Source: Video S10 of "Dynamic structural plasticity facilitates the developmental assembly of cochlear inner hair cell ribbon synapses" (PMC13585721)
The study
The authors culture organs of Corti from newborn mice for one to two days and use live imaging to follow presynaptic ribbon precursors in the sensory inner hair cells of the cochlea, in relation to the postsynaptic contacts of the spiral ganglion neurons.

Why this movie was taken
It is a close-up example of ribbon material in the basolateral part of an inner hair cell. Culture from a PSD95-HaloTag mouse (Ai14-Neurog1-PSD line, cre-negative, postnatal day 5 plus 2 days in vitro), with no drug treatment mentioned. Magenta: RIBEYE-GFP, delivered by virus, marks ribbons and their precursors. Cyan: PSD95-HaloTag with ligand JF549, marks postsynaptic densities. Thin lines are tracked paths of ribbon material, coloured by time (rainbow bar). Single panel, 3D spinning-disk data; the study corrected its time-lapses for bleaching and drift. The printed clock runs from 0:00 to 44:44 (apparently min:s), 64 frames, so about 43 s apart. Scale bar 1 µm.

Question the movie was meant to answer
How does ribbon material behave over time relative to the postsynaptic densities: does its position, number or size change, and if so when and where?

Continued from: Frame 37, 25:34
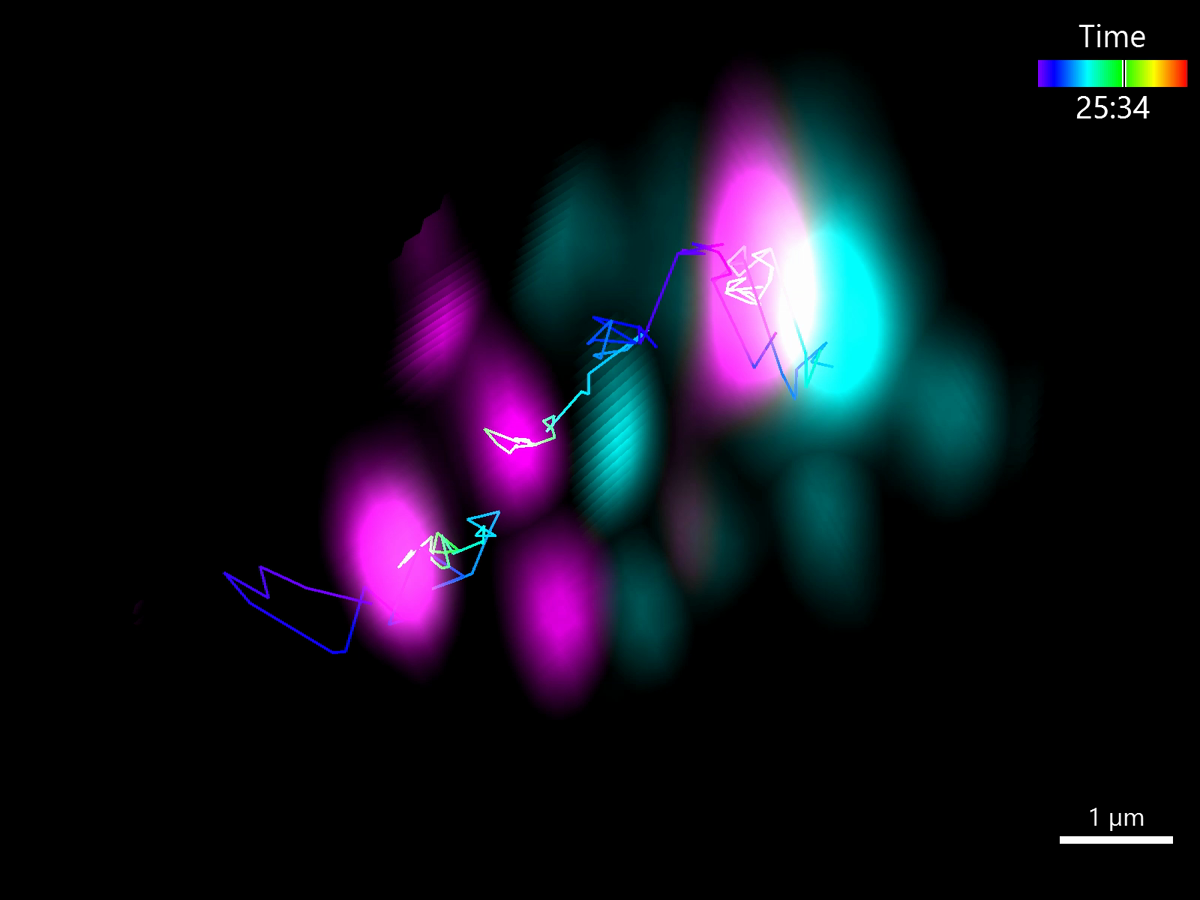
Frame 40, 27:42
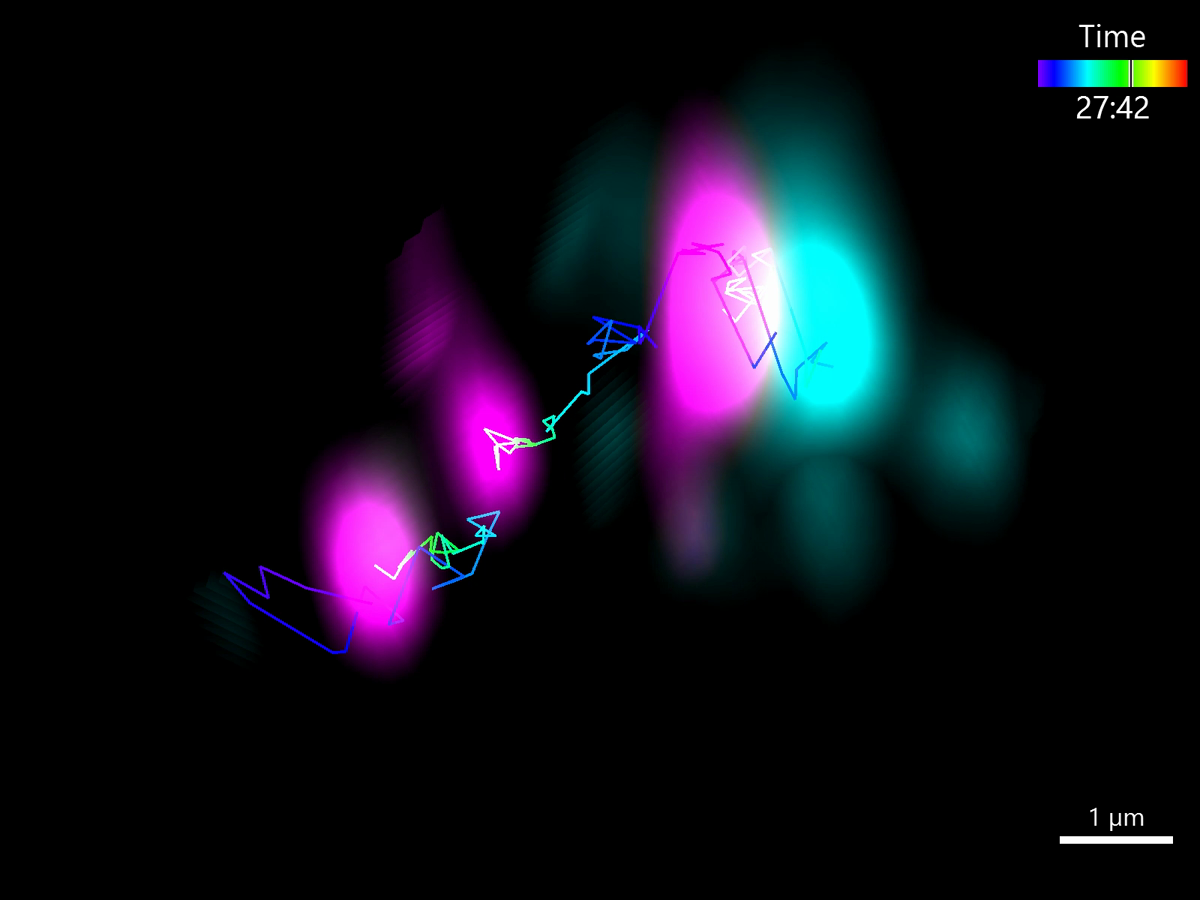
The hair cell's satellite RIBEYE body reaches the small precursor and can no longer be told apart from it. It comes about 0.8 µm closer by 26:16, its outline touching the precursor's, and is gone as a separate spot by 26:59. Fusion is possible, but the precursor does not clearly enlarge. The satellite may instead have passed behind it: at 26:59 a RIBEYE spot with cut-off edges appears about 2 µm farther along the same course, then vanishes, which suits material crossing the edge of the imaged depth.

The weak PSD95 cluster that trails the satellite keeps pace, reaching the precursor's inner side by 26:59, and is no longer separate by 27:42. In that frame a faint PSD95 patch appears on the precursor's outer side, near where RIBEYE had just shown. RIBEYE leading and PSD95 following past the same point suits a ribbon-bearing contact moving by, which weakens a purely microtubule-based reading. It could also be unrelated material entering view. The precursor barely moves meanwhile, so tissue drift would have to be local.

The precursor keeps its own PSD95 partner, visible along its edge, consistent with capture. The main ribbon overlaps the strong PSD95 cluster at 26:16, then slides back toward side-by-side contact, repeating the earlier reversible offset.

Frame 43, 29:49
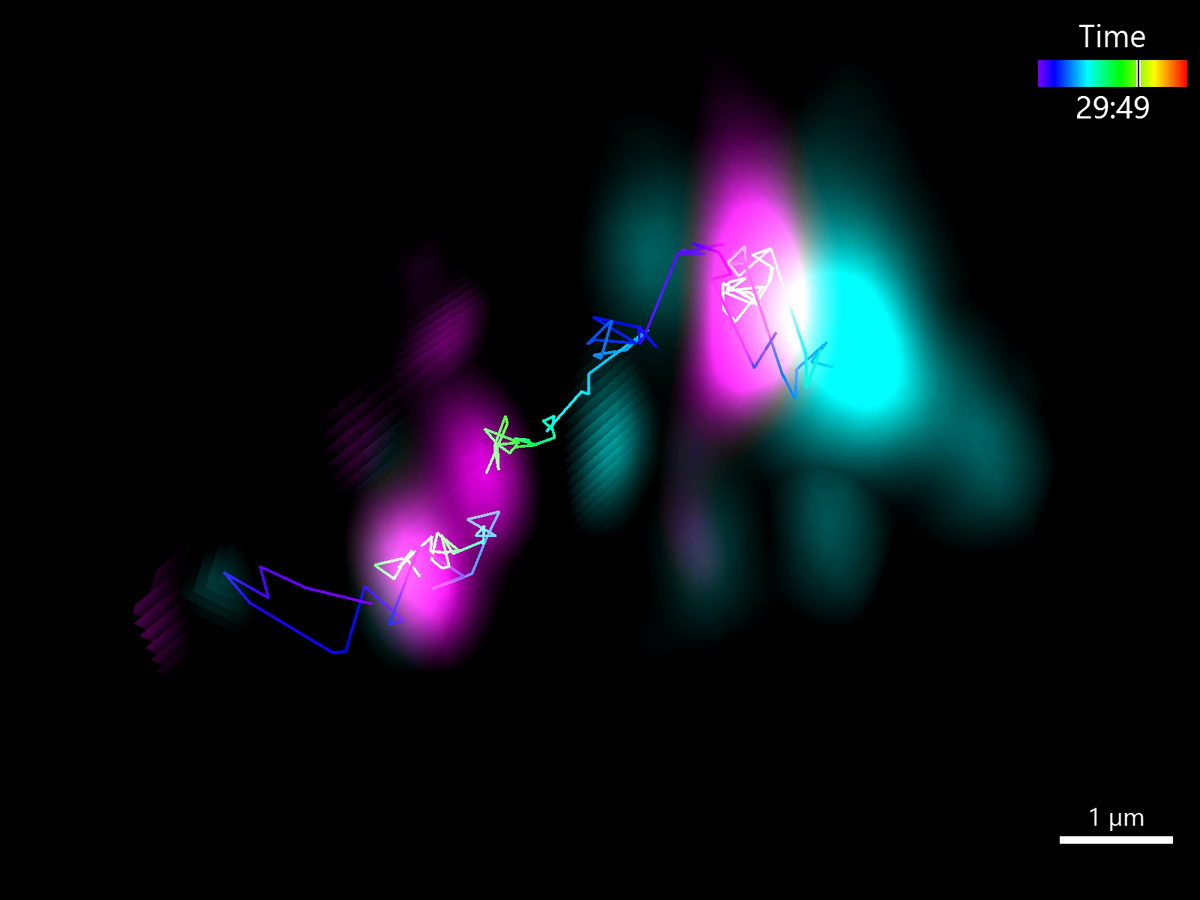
The hair cell's small precursor drifts back about 0.45 µm over two minutes, undoing its recent outward shift. Its PSD95 partner moves a similar distance and stays within about 0.25 µm of it, as loose capture predicts. The precursor has not visibly enlarged since the satellite reached it, so fusion gains no support. RIBEYE reappears farther out at 28:24 and flickers at the edge of the imaged depth, with a faint PSD95 patch beside it at 29:49, keeping passage behind the precursor plausible, though these need not be the same bodies.

The second ribbon steps away, then returns by 29:49 until its outline blurs into the precursor's. Two bodies remain discernible, so this is a close approach rather than visible fusion.

The main ribbon shifts about 0.3 µm into the strong PSD95 cluster at 29:07; the cluster then moves a similar distance the same way, restoring their side-by-side contact. Both sides of the synapse thus end displaced together. The precursor and one weak PSD95 cluster shift similarly, so local tissue movement probably contributes, although the second ribbon does not follow.

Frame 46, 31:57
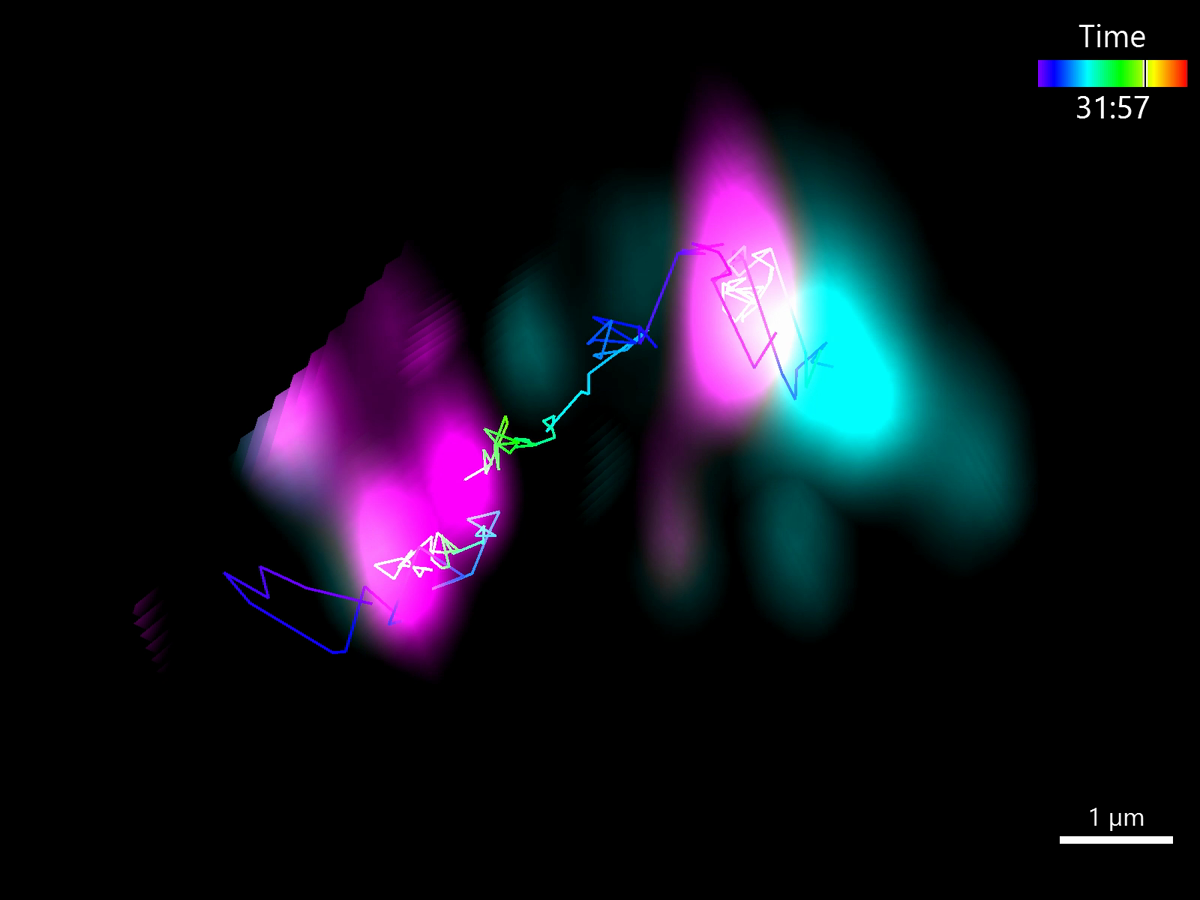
A ribbon-bearing contact probably comes into view here rather than being built. At 31:57 a bright RIBEYE body overlapping PSD95 appears on the outer side of the small precursor, where only faint RIBEYE flickered at 29:49. Pre- and postsynaptic markers arriving together within 43 s, with a sharply cut-off edge, suit an existing synapse shifting into the imaged depth. Nearby, one weak PSD95 cluster fades as another appears higher up, which also points to tissue movement or tilt.

The second ribbon brightens steadily from 30:32, before this body arrives, so merging with it cannot explain the start. Growth by taking up RIBEYE is possible, but a depth change is equally plausible. It steps about 0.3 µm toward the small precursor at 31:57; their outlines blend, yet two peaks remain, so no fusion is seen. The precursor keeps PSD95 along its outer side, consistent with loose capture.

The main ribbon and strong PSD95 cluster remain side by side, while faint RIBEYE persists over a weaker PSD95 cluster beyond the mass.

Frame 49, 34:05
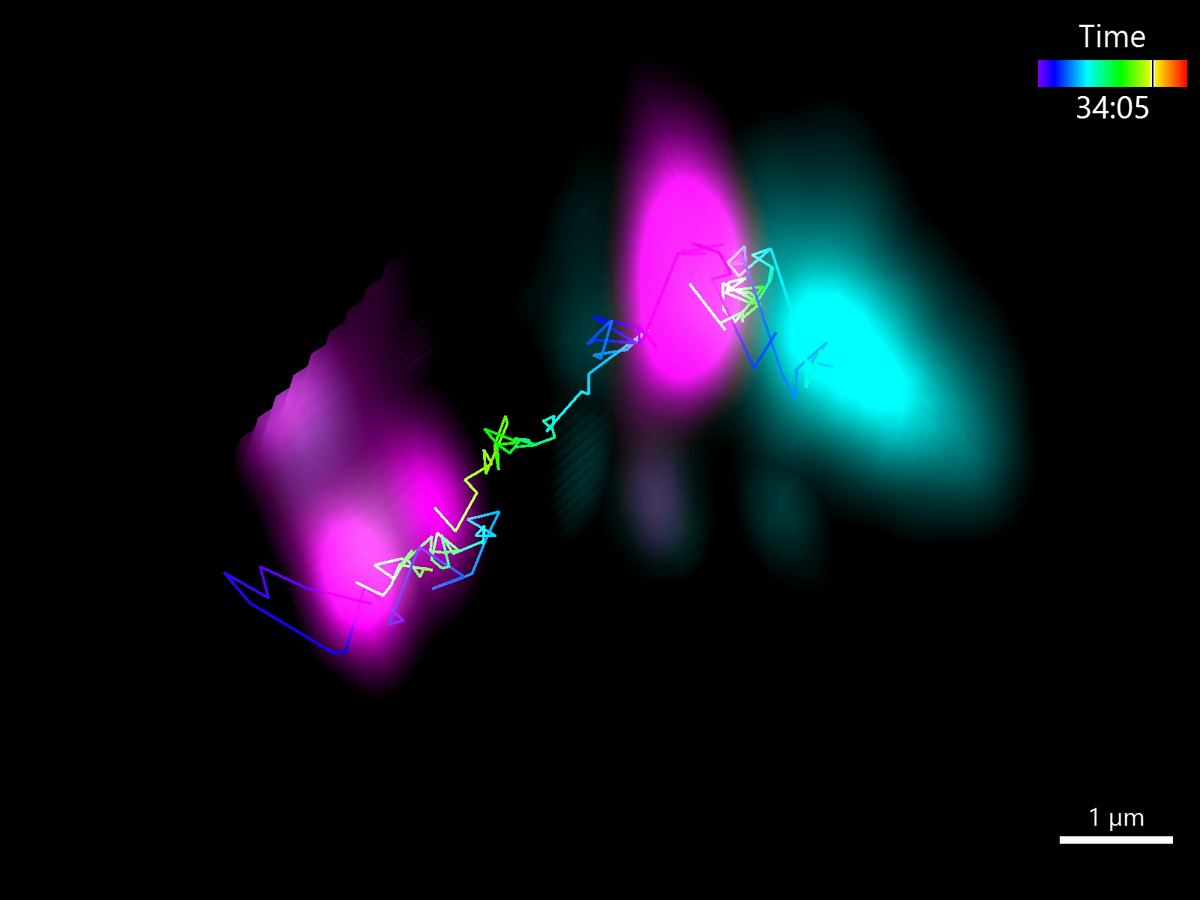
The second ribbon and the small precursor keep touching without visibly fusing. The second ribbon moves about 0.4 µm toward the precursor; they blur into one body at 33:22, but two peaks return by 34:05 as the precursor shifts about 0.3 µm outward, still overlapped by PSD95. The second ribbon also dims sharply at 32:40, when the main ribbon dims too, then recovers. Growth by RIBEYE uptake, which I left open at 31:57, now looks unlikely; a depth or focus change fits better.

The main ribbon pulls about 0.4 µm farther from the strong PSD95 cluster by 34:05, so that their centres lie about 1.6 µm apart, the widest so far, and their bright overlap is gone, although dim edges still touch. In that same step the ribbon moves about 0.5 µm and the strong cluster about 0.25 µm in a broadly similar direction, and weak PSD95 clusters shift 0.3 to 0.4 µm, so local tissue movement probably carries the whole contact while the ribbon slides or tilts within it. Earlier, smaller offsets reversed, so detachment is not shown. The outer contact dims but keeps both markers, supporting an existing synapse at the edge of the imaged depth.

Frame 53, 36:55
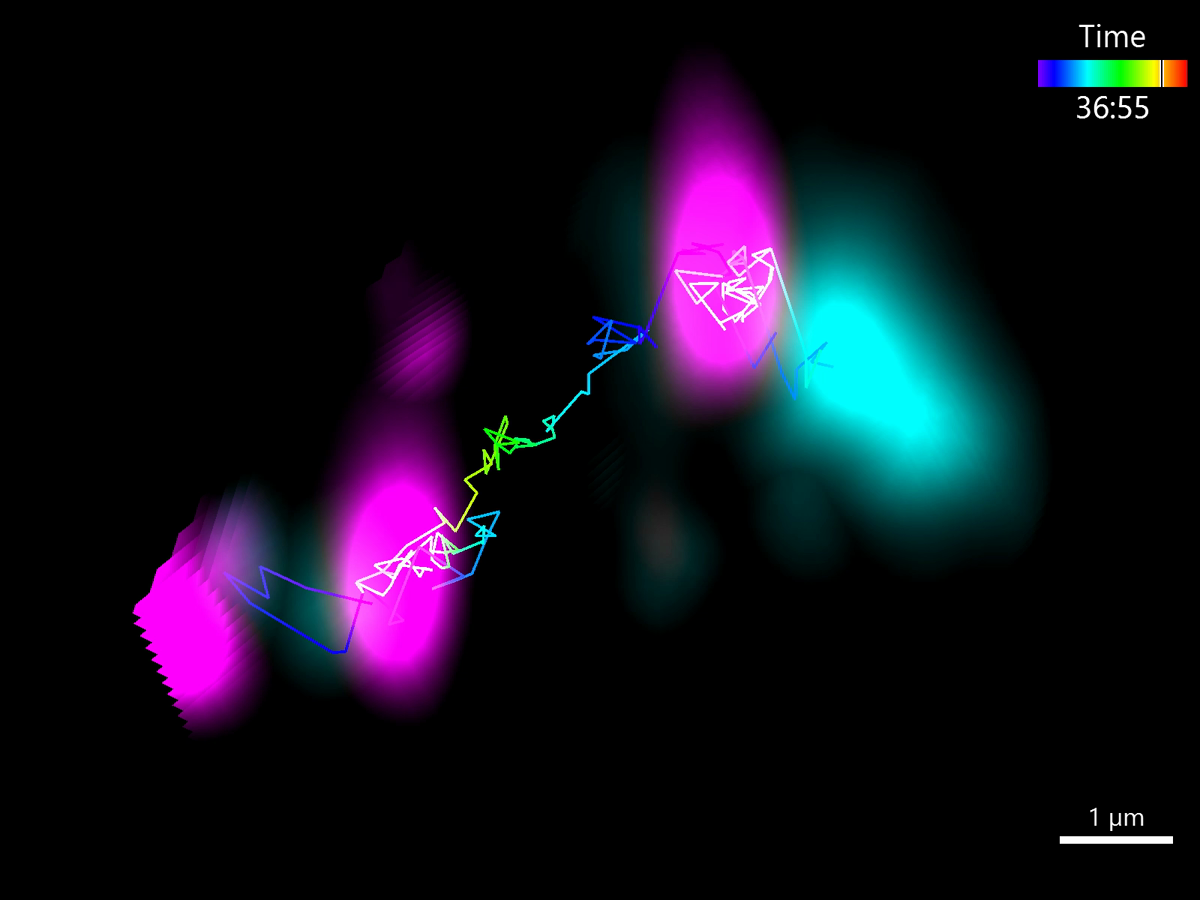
The hair cell's second ribbon and small precursor now probably fuse, the strongest candidate fusion so far. They are still two peaks at 34:48, but by 35:30 the second ribbon's track runs into the precursor, and at 36:13 and 36:55 a single broad oval remains. At 33:22 a similar blend resolved within 43 s; this one lasts three frames, and the saturated core is now about 1.5 to 1.7 µm long, against about 1.2 µm for the precursor at 34:05. The outer ribbon was also joined to the precursor's outline at 34:48 and 35:30, so it could have supplied some of that material, and precise alignment in depth could mimic fusion. PSD95 stays along the body's outer side, so any fusion took place beside a postsynaptic contact.

The outer contact's two markers come apart at 36:13, when its PSD95 remains largely without RIBEYE. Bright RIBEYE instead fills the cut-off edge almost 2 µm away, where a sliver already showed at 34:48. By 36:55 that PSD95 has shifted about 0.8 µm and lies against the edge RIBEYE, so the pair may have moved together with a lag, or this is another ribbon. My intact-synapse reading is weaker but not excluded.

The main ribbon shifts back and forth within about 0.4 µm, its edge still touching the dim fringe of the strong PSD95 cluster.

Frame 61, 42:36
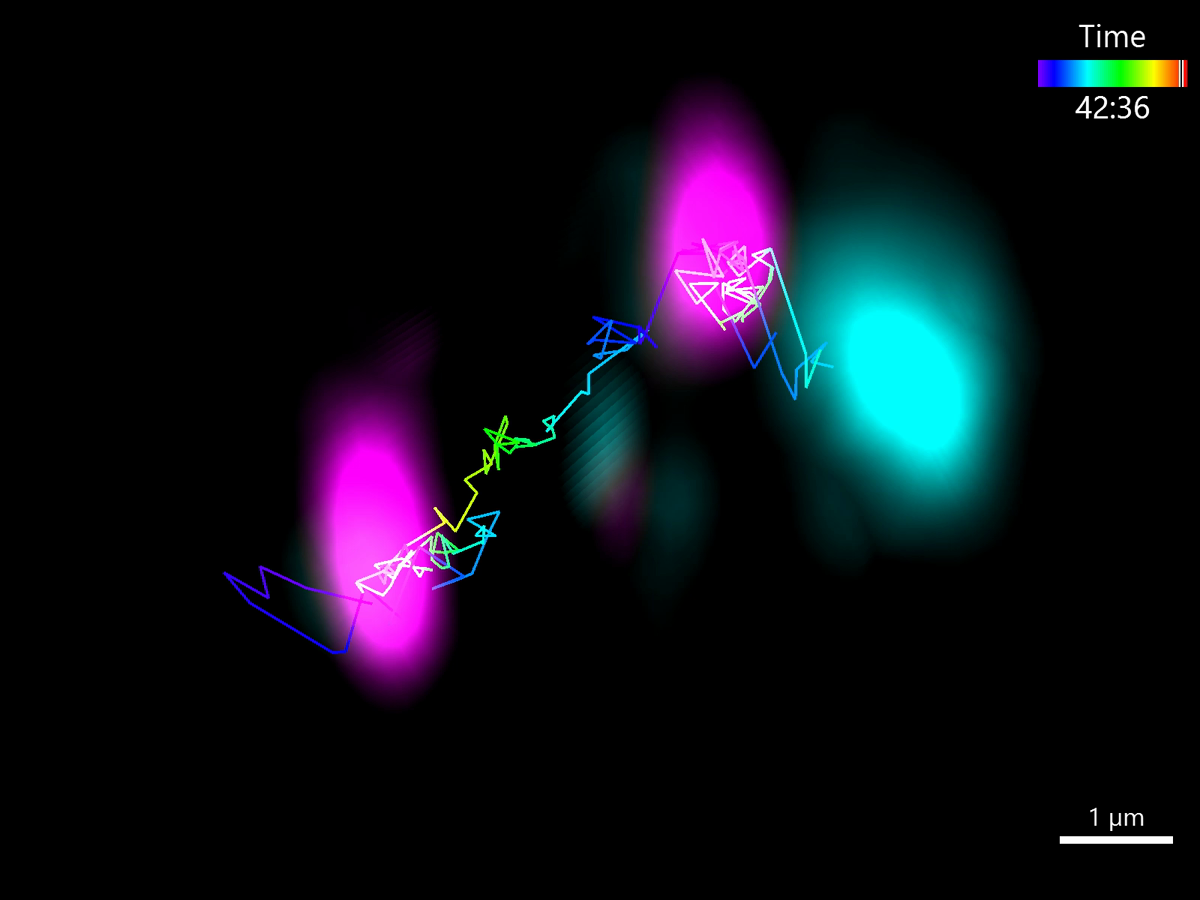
The hair cell's second ribbon and small precursor remain a single RIBEYE body for the whole interval, over six minutes now, which strengthens the case for fusion. No second peak returns, unlike the blend at 33:22. The body repeatedly widens and narrows, and by 42:36 it is longer and slightly bent. That could be a merged ribbon tilting or rounding up slowly, but two ribbons lying tightly together still fit. Its PSD95 partner persists throughout, centred about 0.2 to 0.5 µm away toward the outer side and partly masked by the ribbon.

The outer RIBEYE fades within 43 s and is gone by 39:03, as is the PSD95 next to it. The fused body shows no matching lasting growth, so this material probably left the imaged depth.

The main ribbon jitters while the strong PSD95 cluster becomes more compact, and their centres stay about 1.7 to 2.0 µm apart, with only the dim PSD95 fringe touching. Bright overlap has not returned since 34:05, so this offset lasts far longer than the earlier, reversible ones. It could be a ribbon left at the contact's edge or a terminal drawing in; loss of all contact is unproven. Elsewhere, a weak PSD95 cluster brightens with faint RIBEYE at its lower end; its striped, cut edge suggests an existing contact entering view.

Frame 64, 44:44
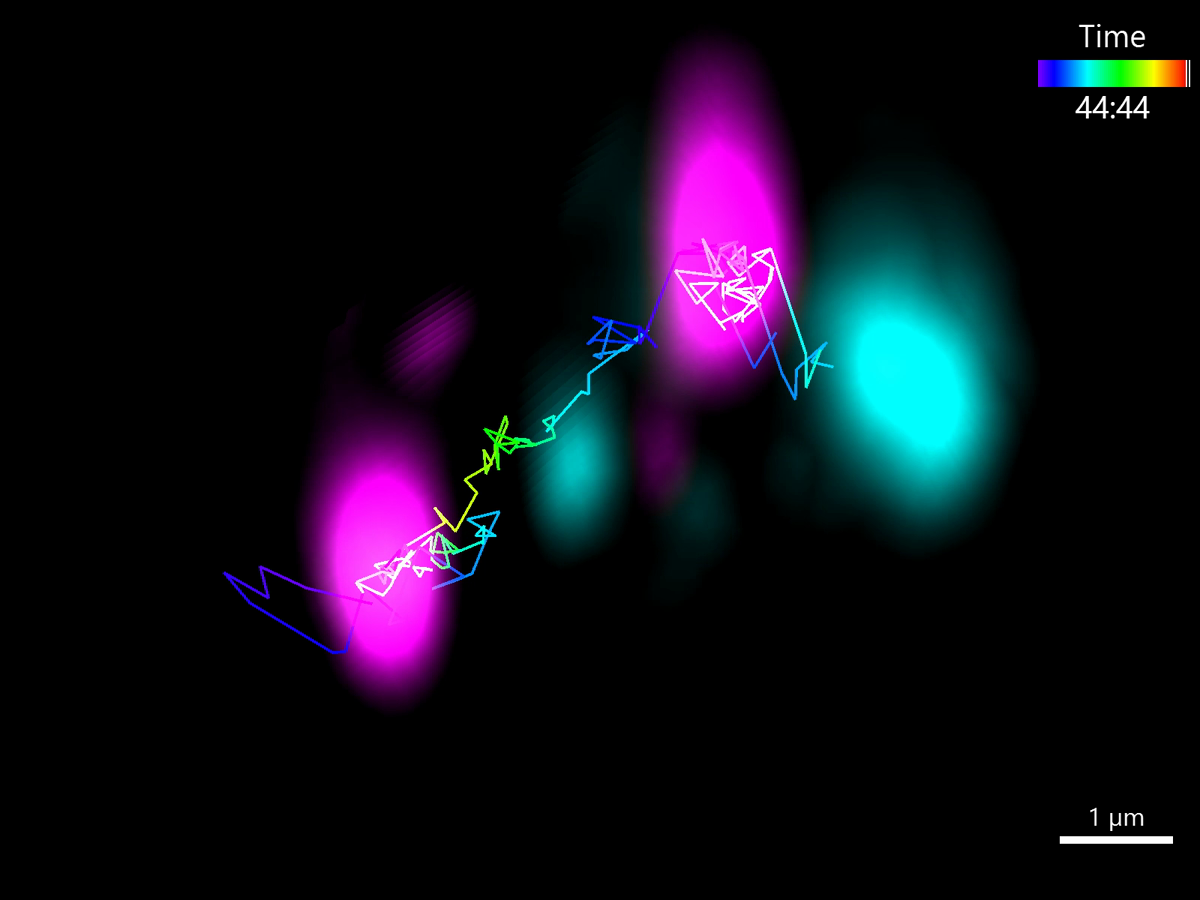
The hair cell's second ribbon and small precursor end the movie as one RIBEYE body, single for over eight minutes, which further favours fusion after the second ribbon's roughly 3 µm journey in bouts. The bent shape at 42:36 shortens to a broader oval by 44:44, as a rounding or tilting ribbon would, though tight apposition remains possible. Its PSD95 partner is still there at 44:44, now directly beneath the bright RIBEYE instead of at its outer side, so it is masked in the merged view. The body therefore ends the movie at a postsynaptic contact, as expected for a captured ribbon.

The weak PSD95 cluster between the two large RIBEYE bodies brightens and shifts about 0.35 µm toward the fused one, but the faint RIBEYE at its lower end is gone by 43:19. My reading of a ribbon-bearing contact entering view is therefore weaker. At 44:44 faint RIBEYE reappears below the main ribbon, resembling earlier satellites, while RIBEYE above the fused body flickers at the edge of the imaged depth.

The strong PSD95 cluster's dim fringe broadens toward the main ribbon at 43:19, then retreats, leaving them side by side with centres about 2 µm apart. Lasting detachment remains unproven.

